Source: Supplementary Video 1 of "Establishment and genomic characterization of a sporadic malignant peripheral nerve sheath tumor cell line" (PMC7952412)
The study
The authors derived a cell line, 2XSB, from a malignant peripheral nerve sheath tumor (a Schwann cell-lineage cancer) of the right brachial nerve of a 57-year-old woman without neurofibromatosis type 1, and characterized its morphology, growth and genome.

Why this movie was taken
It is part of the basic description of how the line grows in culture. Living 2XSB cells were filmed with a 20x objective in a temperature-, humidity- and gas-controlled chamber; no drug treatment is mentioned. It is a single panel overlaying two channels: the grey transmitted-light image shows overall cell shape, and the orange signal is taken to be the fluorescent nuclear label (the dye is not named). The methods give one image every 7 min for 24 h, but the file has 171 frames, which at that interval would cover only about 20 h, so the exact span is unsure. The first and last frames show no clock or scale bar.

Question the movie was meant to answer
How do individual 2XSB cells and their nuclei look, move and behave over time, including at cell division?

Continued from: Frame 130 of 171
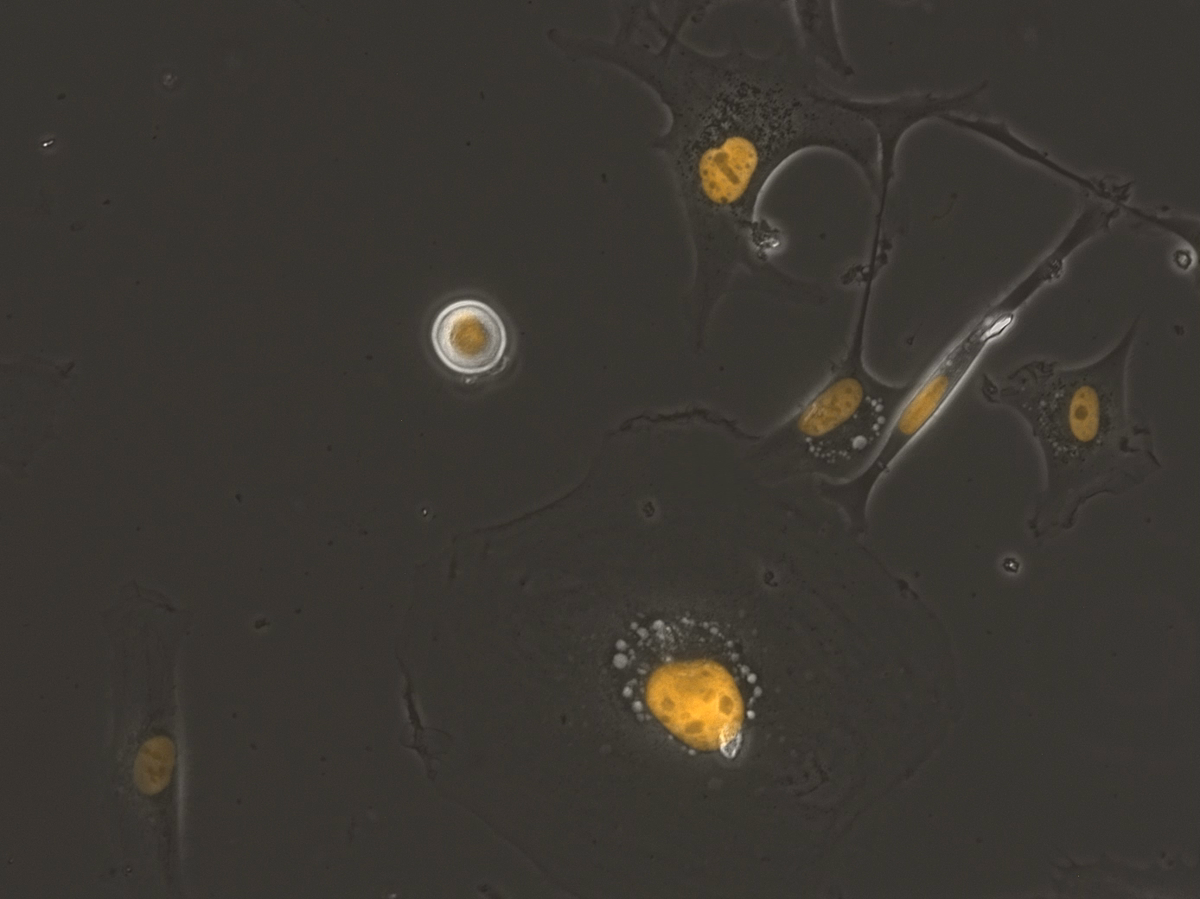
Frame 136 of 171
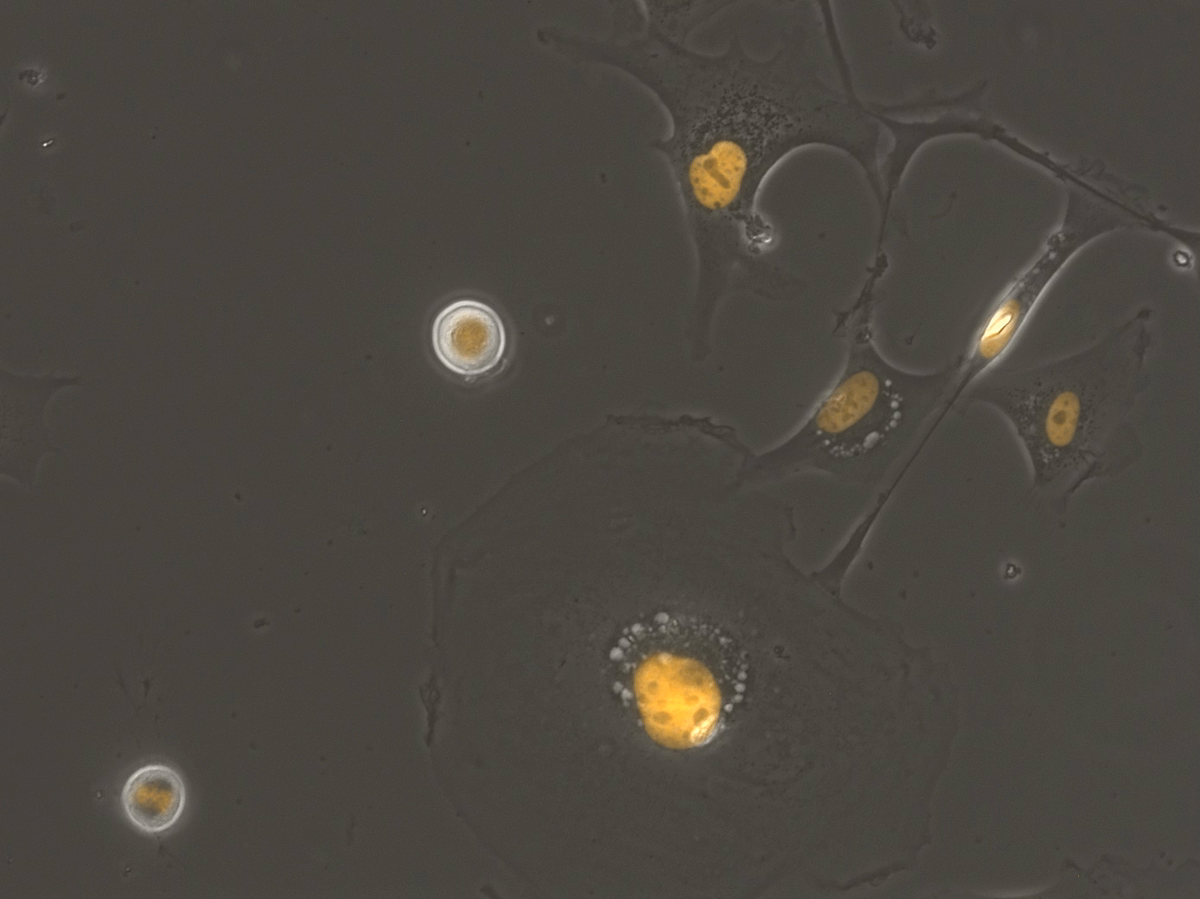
A third cell now enters mitosis: the flat, elongated cell standing apart on the giant's far side. Its ends pull in within about one frame while its nucleus still looks intact. One frame later the chromatin is an irregular mass, and within roughly 35 minutes of flat interphase (at 7 minutes per frame) the cell is a phase-bright sphere, fitting nuclear envelope breakdown and prometaphase. As in the central cell, rounding precedes obvious condensation.

The central cell remains rounded after more than two hours without separating its chromosomes. Its disc stays broad, so plate tilt and lost alignment remain indistinguishable, and prolonged checkpoint arrest is increasingly plausible.

The spindle-shaped sister moves away from the giant. Her nucleus accelerates along her body until it passes the stationary refractile lens, which accounts for its apparent brightening, while her rear stretches into a tail anchored at the giant's margin. The daughter spreads into the vacated space. The former partner advances, then loses its ruffles near the sister, and the giant refills its withdrawn flank.

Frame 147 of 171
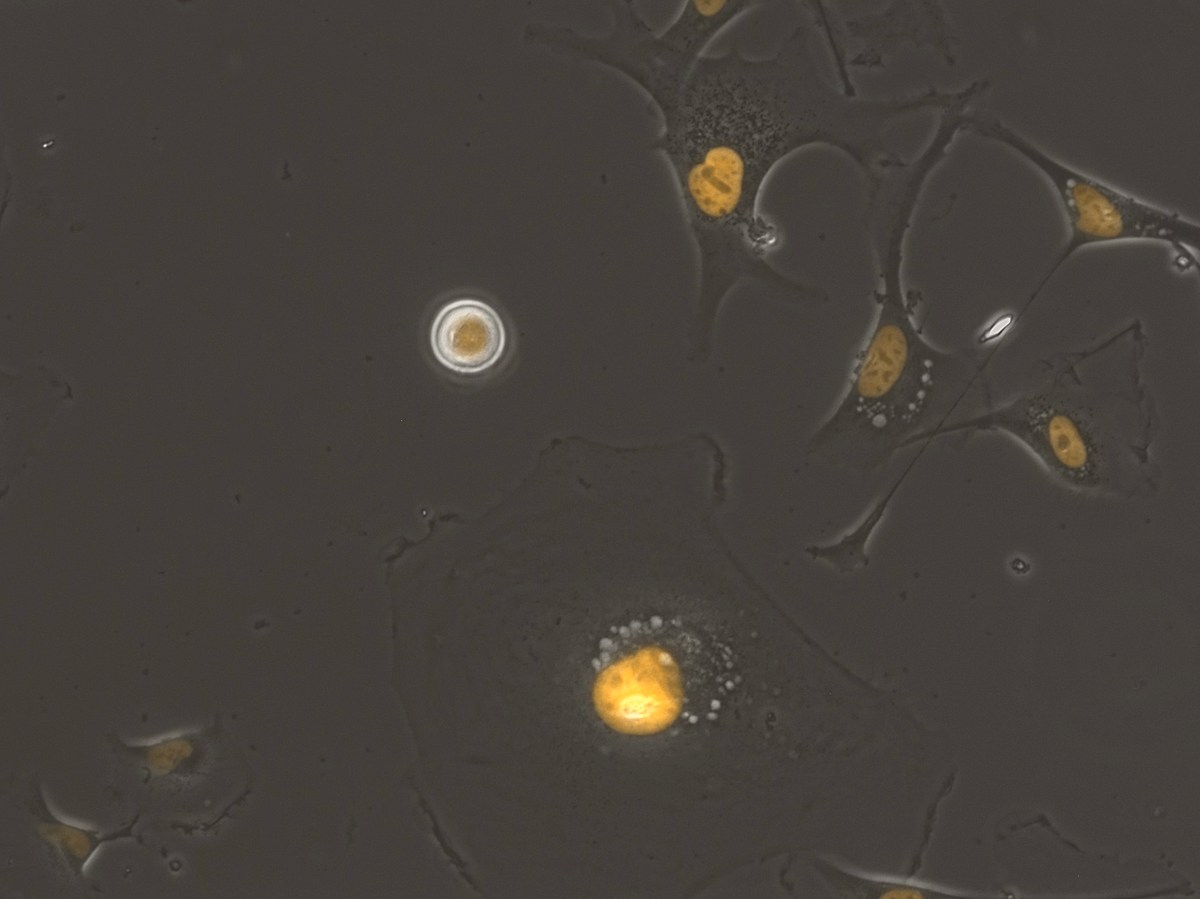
The third mitotic cell completes a two-way division. Its chromatin aligns as a plate, seen edge-on as a bar and then for one frame as a broad disc, and within about 14 minutes (at 7 minutes per frame) of the bar a furrow separates two chromatin masses. The new surfaces bleb, then one daughter flattens before the other; both end with ruffling lamellae and dim, decondensing nuclei. The central cell, rounded for nearly four hours, still has not segregated its chromosomes. Because a neighbour divided promptly, a culture-wide block is unlikely, and a cell-specific attachment or spindle fault is more plausible.

The spindle-shaped sister's nucleus speeds away early, then slows near her new front, leaving the refractile lens behind. Her tail foot stays anchored and fans out after the giant's edge recedes, so it probably grips substrate. The daughter also loses the giant's contact, and her nucleus backs toward her old stalk. The former partner extends a process toward her, while the giant spreads and shifts its nucleus toward the new daughters.

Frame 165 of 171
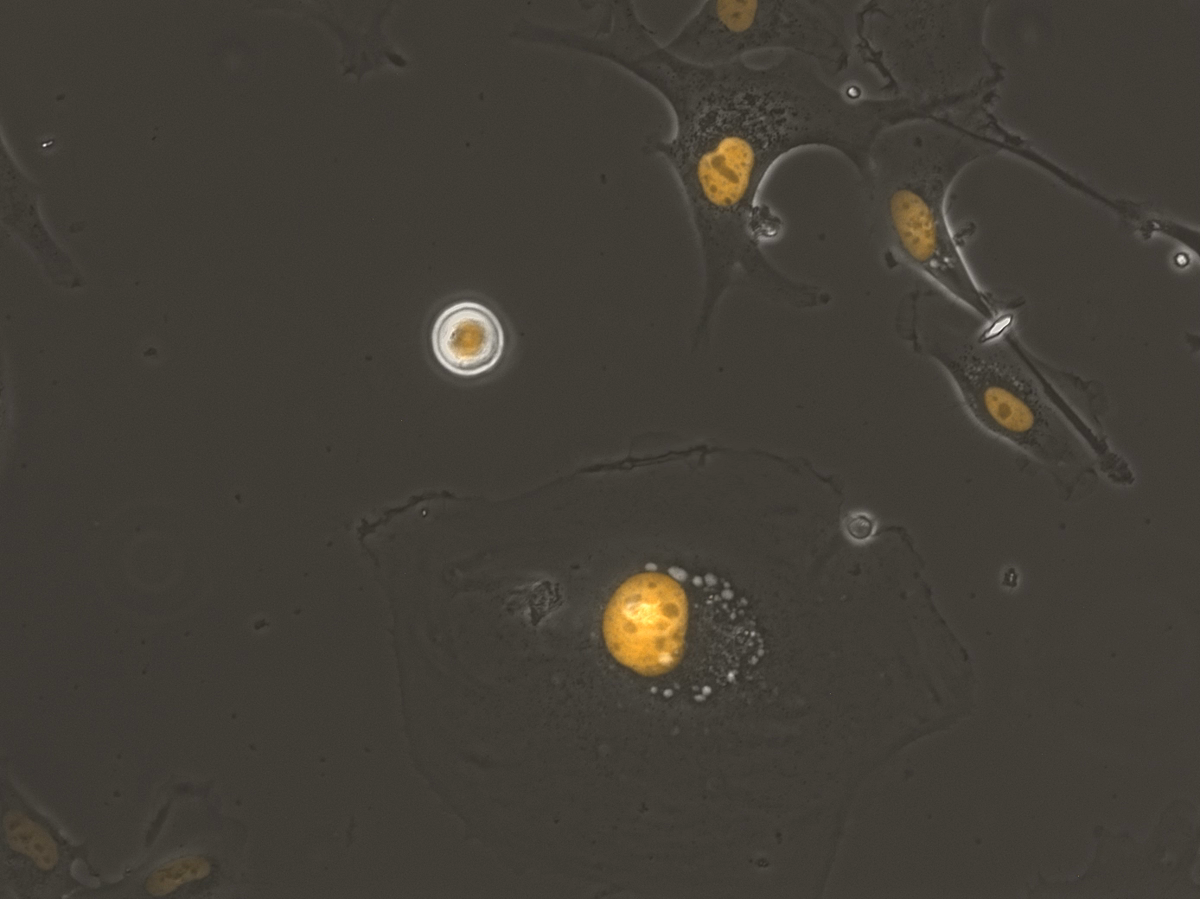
The migrating sister probably leaves a piece of herself behind. Within about 21 minutes (at 7 minutes per frame) her thin tail parts while its foot stays put, supporting substrate grip. With no link visible, the foot is probably a nucleus-free fragment, yet it repeatedly draws in and re-extends, as if it kept working actomyosin, before rounding up at the giant's edge. Her nucleus leaves the field, ahead of another long process.

The former partner's ruffling process reaches the daughter's base. The daughter holds her nucleus there for over an hour, then lets go and moves it quickly back up her old stalk, trailing a process with a knobbed tip. The former partner advances into the vacated space. Contact inhibition is plausible, though a tension-driven release could look the same.

The giant's nucleus turns and advances toward the central cell as its vesicles shift to one flank. The central cell, rounded for nearly six hours, still shows no segregation. Its chromatin disc narrows at times toward a thick bar while its total nuclear label holds steady. This fits a persisting chromosome mass that turns or rearranges on its spindle, and gives no sign that chromatin is being lost. The newest daughters stay close together and flat.

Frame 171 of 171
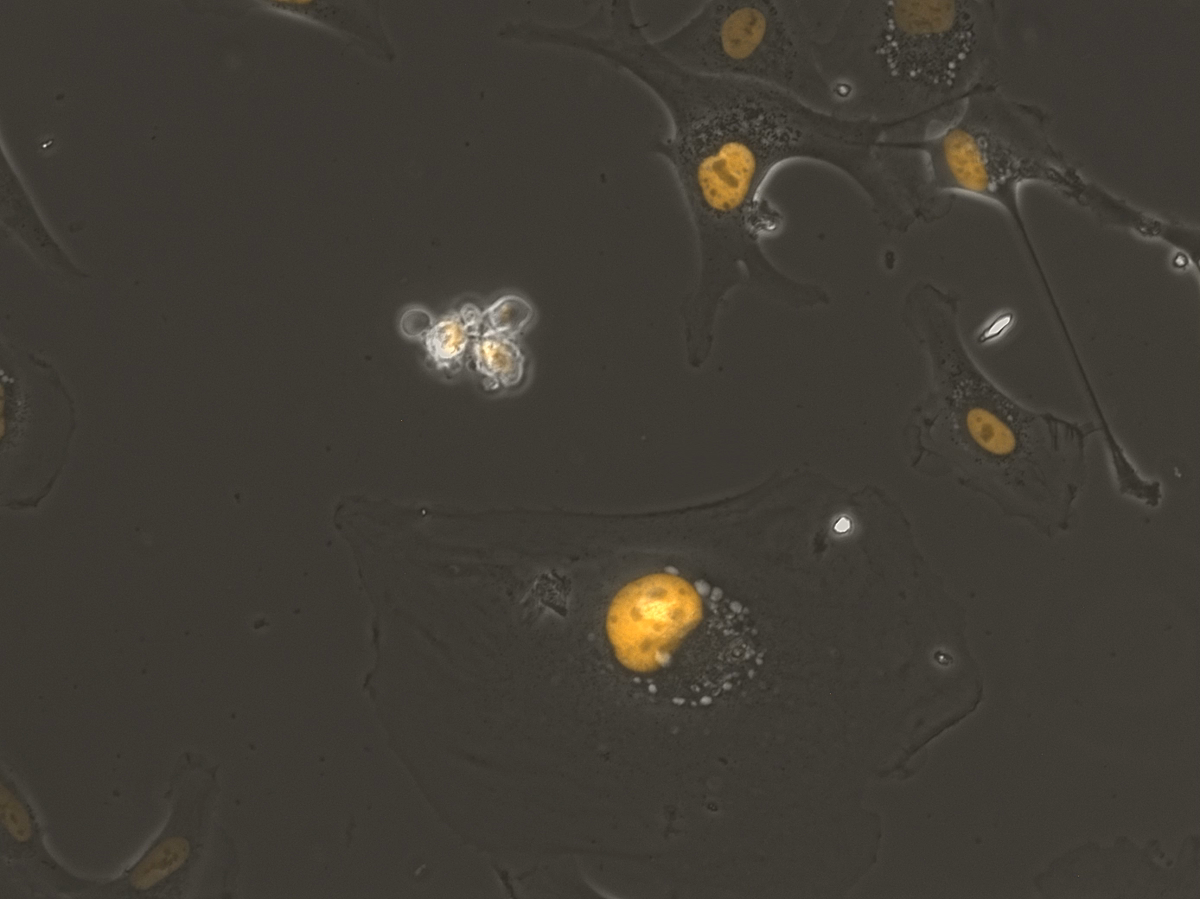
The central cell's long mitotic arrest ends in a late and faulty-looking chromosome segregation. About 14 minutes before the end (at the 7-minute interval) the sphere is still intact, but its single chromatin mass has split into two large masses of similar label and a small third one, roughly 5–7% of the total. One frame later a furrow indents the cell between the large masses while the surface blebs, and the third mass sits in a separate lobe. In the last frame two refractile bodies carry the large masses, a paler lobe holds the small one, and clear blebs carry no label. Because segregation comes before the surface breaks up, delayed anaphase with turbulent cytokinesis fits better than direct collapse. The third mass suggests missegregated chromosomes or a minor third pole. Neither daughter is seen to spread, so death after this exit remains possible.

The daughter's nucleus keeps moving up her old stalk while her foot stays anchored, stretching the stalk into a taut tail that swings clear of the refractile lens. The former partner ruffles and spreads away from that tail. The migrating sister's fragment shrinks to a compact bright body, probably losing its activity. The giant's nucleus barely travels but becomes deeply indented beside its vesicles as its domed front flattens inward.

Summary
2XSB cells crawl by patchy lamellar protrusion, probably actin-driven, against substrate grip and contractile tension. Polarity is short-lived: cells switch fronts, nuclei advance and retreat, and stretched tails release within about one frame. The central cell was the exception, migrating steadily from about 6 to 12 h (at 7 minutes per frame). The giant cell kept spreading and refilling its margin without dividing, while its nucleus repeatedly changed course.

Three cells entered mitosis. The larger paired cell rounded by about 8 h, held a plate for at least 42 minutes, separated its chromosomes at about 9.1 h and left two spread daughters by about 10.7 h. The distant elongated cell rounded at about 15–16 h and divided at about 16.2 h, less than an hour after its ends drew in. The central cell rounded at about 13 h, formed a plate within minutes, then stayed rounded for about 6.5 h with its total nuclear label unchanged. At about 19.6 h its chromatin split into two large masses and a small third one, and the cell furrowed and blebbed. This is most likely a late, faulty division, but the movie ends before the products' survival is known. Both clear divisions gave daughters that reattached unequally and then respread.

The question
The movie answers the question partly. Interphase appearance and movement are clear: cells range from spindle-shaped to giant, nuclei are oval, notched or very large, and shape and direction change often (frames 1, 45, 93, 130). Division is clear for two cells, which round, align chromosomes, separate them and respread (frames 71–93 and 130–147). The central cell's long arrest is clear (frames 114–165), as is its late uneven segregation (frames 169–171), but the fate of its products is not. With few cells, an uncertain interval and no scale bar, the movie cannot give representative speeds, mitotic durations or failure rates. It also cannot establish contact inhibition, because touching was often unresolved and tension release could explain the same retreats.

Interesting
The central cell's arrest and three-part chromatin could reflect a multipolar spindle or faulty chromosome attachment. In other cancer and transformed lines, multipolar mitoses spend longer in metaphase and share DNA unevenly (PMC2289843). I am confident of the delay and of the third mass but not of the cause; lagging chromosomes, DNA damage or light and dye toxicity are also possible. Filming labelled tubulin, centrosomes, centromeres and chromosomes at lower light doses, with brief checkpoint (MPS1) inhibition and a caspase reporter, would separate these.

The giant cell's very large, strongly labelled nucleus could mean polyploidy, perhaps after failed cytokinesis or endoreplication. Its summed nuclear signal was about four times that of the larger paired cell shortly before that cell divided, and the study's other two movies show large cells with several nuclei. I am moderately confident, since the label is not calibrated and the giant's origin was not seen. Quantitative DNA staining, chromosome FISH and longer lineage tracking would test this and whether such cells still divide.

The migrating sister's tail foot appeared to separate, then drew in and re-extended before rounding up. It may be a nucleus-free fragment that briefly kept its motility machinery. I am fairly confident it lacked a nucleus but less sure it was fully severed. Membrane and actin reporters, photobleaching across the link and myosin inhibition would test this.

